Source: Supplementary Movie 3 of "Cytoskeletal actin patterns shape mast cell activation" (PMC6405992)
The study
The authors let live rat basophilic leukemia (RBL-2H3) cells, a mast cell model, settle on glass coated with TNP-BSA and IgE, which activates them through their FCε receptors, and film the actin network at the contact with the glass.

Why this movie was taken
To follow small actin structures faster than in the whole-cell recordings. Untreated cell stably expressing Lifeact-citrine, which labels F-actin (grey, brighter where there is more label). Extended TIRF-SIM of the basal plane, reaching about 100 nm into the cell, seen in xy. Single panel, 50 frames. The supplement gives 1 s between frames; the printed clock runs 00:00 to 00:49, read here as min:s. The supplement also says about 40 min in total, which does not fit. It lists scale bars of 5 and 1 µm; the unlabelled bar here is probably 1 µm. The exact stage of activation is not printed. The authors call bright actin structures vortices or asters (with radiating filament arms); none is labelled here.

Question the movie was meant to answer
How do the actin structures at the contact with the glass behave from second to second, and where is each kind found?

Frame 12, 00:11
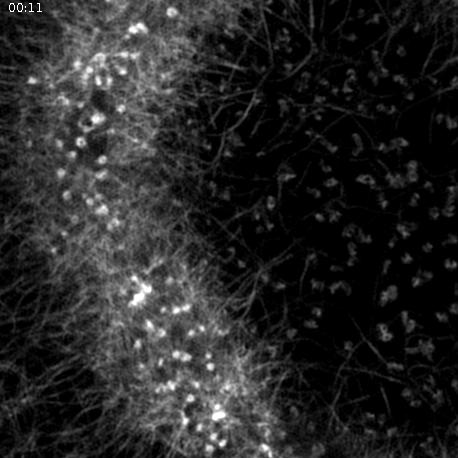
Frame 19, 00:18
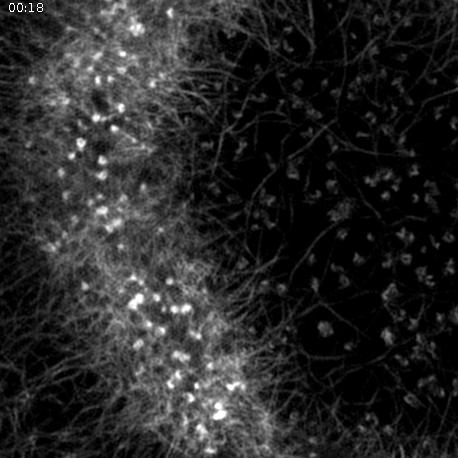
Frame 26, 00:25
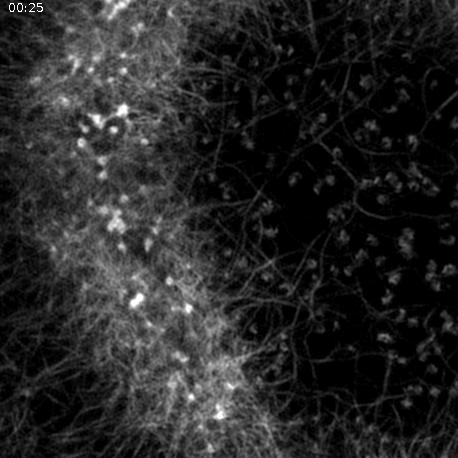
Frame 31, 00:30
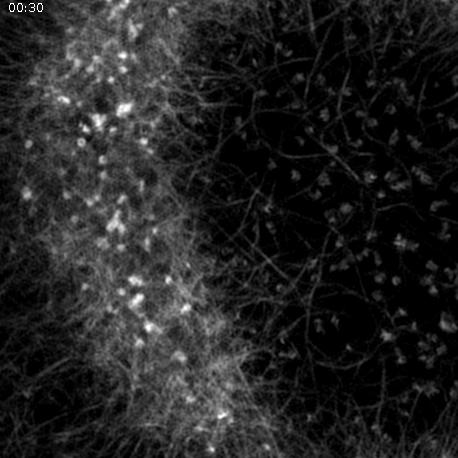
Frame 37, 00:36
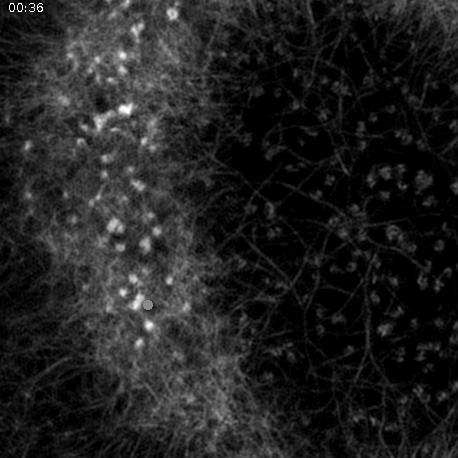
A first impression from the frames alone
One actin gap reopens at the same place with nearly equal spacing (onsets about 00:11, 00:28, 00:46). Seen: the gap opens three times at one site, closing or partly filling in between, while foci persist at its edge. The onsets are about 17-18 s apart, and the notes did not remark on this regularity. Established (recalled, no citation checked): antigen-stimulated RBL cells can show cortical actin and Cdc42/F-BAR oscillations with periods of tens of seconds. Inference: this could be a local oscillator, or mesh dissolving repeatedly over a fixed structure such as a granule. Two intervals cannot establish a period.

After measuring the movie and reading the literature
One actin gap reopens, but no rhythm shown
In one stimulated mast-like cell, a half-micrometre gap in the actin mesh opens, fills and opens again at nearly the same place, but three openings register in only 9 of 24 ways of measuring it, and random fluctuation can give the same pattern.

The test that matters most could not be run: a period needs many cycles, and this film holds at most two intervals. Granule, membrane and Cdc42 labels are also absent, so cause is untested. The test that could be run, against random traces matched to this site, goes against a rhythm.

What is seen is local loss and return of actin mesh. At one spot between bright foci, in one cell, Lifeact drops to about a fifth of its surroundings at 14 s, recovers to two thirds at 22 s, drops again at 32-36 s, recovers to half at 40 s, and is dropping as the film ends. Drift, focus and fading do not explain it.

The claim of three nearly equally spaced openings is narrower than it looked. It registers in 9 of 24 combinations of disc and threshold, with intervals of 17-22 s and then 15-20 s. Among 14 gap sites in the band, this is the one clear three-time patch, with a marginal second. Its neighbour shared only the first of these openings. Random traces with the same variance and memory open three or more times in 18-66% of runs, and about a fifth of those with exactly three are as regular. One statistic favours rhythm: a peak this concentrated at exactly three cycles is found in 0.9% of random traces, or 6.6% at any frequency of two or more cycles, but the site was chosen by eye.

Movie 5 changes the balance. With looser criteria and a doubtful frame interval, 80 of its 111 interior gap sites open more than once, and the listed ones are unevenly spaced, though some round gaps stay open throughout. Reopening is therefore probably ordinary behaviour of this mesh rather than a property of one special site.

I favour irregular remodelling at a weak spot (70%). NK cells show the same kind of behaviour: clearances that come and go at random, independently of granules (PMC5835143). A fixed object below the mesh remains possible (18%), since the source links an opening to Annexin V gain, but that opening was stable. A local oscillator (7%) and a local membrane lift (5%) are untested; Supplementary Fig. 4 checks the membrane only coarsely and in other cells.

The source's Fig. 2c uses this field but ends at 10 s. What is left as new is one mast-cell example at 1 s resolution. Several minutes at 1 s with a granule marker and membrane dye would decide: openings always over a granule, a matching membrane dip, or a stable period across sites.

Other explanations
1. Mesh thinning over a fixed object (granule, invagination): 18%. Untestable here: no granule marker. For: the source links an abrupt ~1 µm opening to Annexin V gain (Fig. 4b-d); some round Movie 5 gaps stay fixed in place. Against: the source's opening stays stable, and this one refills.

2. Local Cdc42/F-BAR/Arp2/3 oscillator: 7%. Untested: needs a long film and a second label. For: RBL-2H3 Arp2/3 puncta cycle at fixed loci, asynchronously (PMC11378572); the spectral peak above. Against: at most two intervals; random traces reproduce them; the adjoining focus does not cycle with the gap; the neighbour drops out.

3. Local membrane lift or other imaging artefact: 5%. Untested: no membrane label in this movie. Supplementary Fig. 4 checks the membrane at confocal resolution in other cells and cannot settle a 0.5 µm, 100 nm-deep event. Against: sharp, bright edge foci and steady ring.

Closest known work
- PMC5835143, opened by keyword passages: nearest. NK cells on activating glass; clearances continually appear and disappear in a persistent mesh with foci, described as stochastic and independent of granules. What is left as new: one RBL mast-cell example, followed at 1 s, reopening at nearly one site.
- PMC6405992, opened: same cells; an abrupt opening, reported as stable and linked to secretion. Differs: no reopening reported.
- PMC11378572, opened by keywords: RBL-2H3 Arp2/3 and actin puncta recur at fixed loci. Differs: puncta and waves, not mesh gaps.
- PMC5762918, opened by keywords: stimulated cortical waves in immune cells. Differs: travelling waves.
- PMC3172191, PMC3172219: abstracts in search only; NK degranulation at low-density actin.

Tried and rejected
- Drift, focus, bleaching and repeated frames as the cause.
- My first surrogate test (5% with three openings) smoothed the traces and made three openings look rare; replaced by the matched test in a check (18-66%).
- My first wording that only two sites open three times used single pixels in 8 px-edge regions; replaced by the site counts in a check.
- My first reading that Movie 5 gaps stay open was selective: some do, but 80 of 111 interior sites open more than once.
- Synchrony with the neighbouring gap: r = -0.27. Coupling to the adjoining focus: r = 0.10.
- Autocorrelation peak of 0.41 at 19 s: too few cycles to show a period.
- Inward filling: not resolved by radial profiles.
- Movie 9 scan: empty mask, no evidence. Movie 12 ratios: reopenings occur at near-zero mesh signal and were discarded.

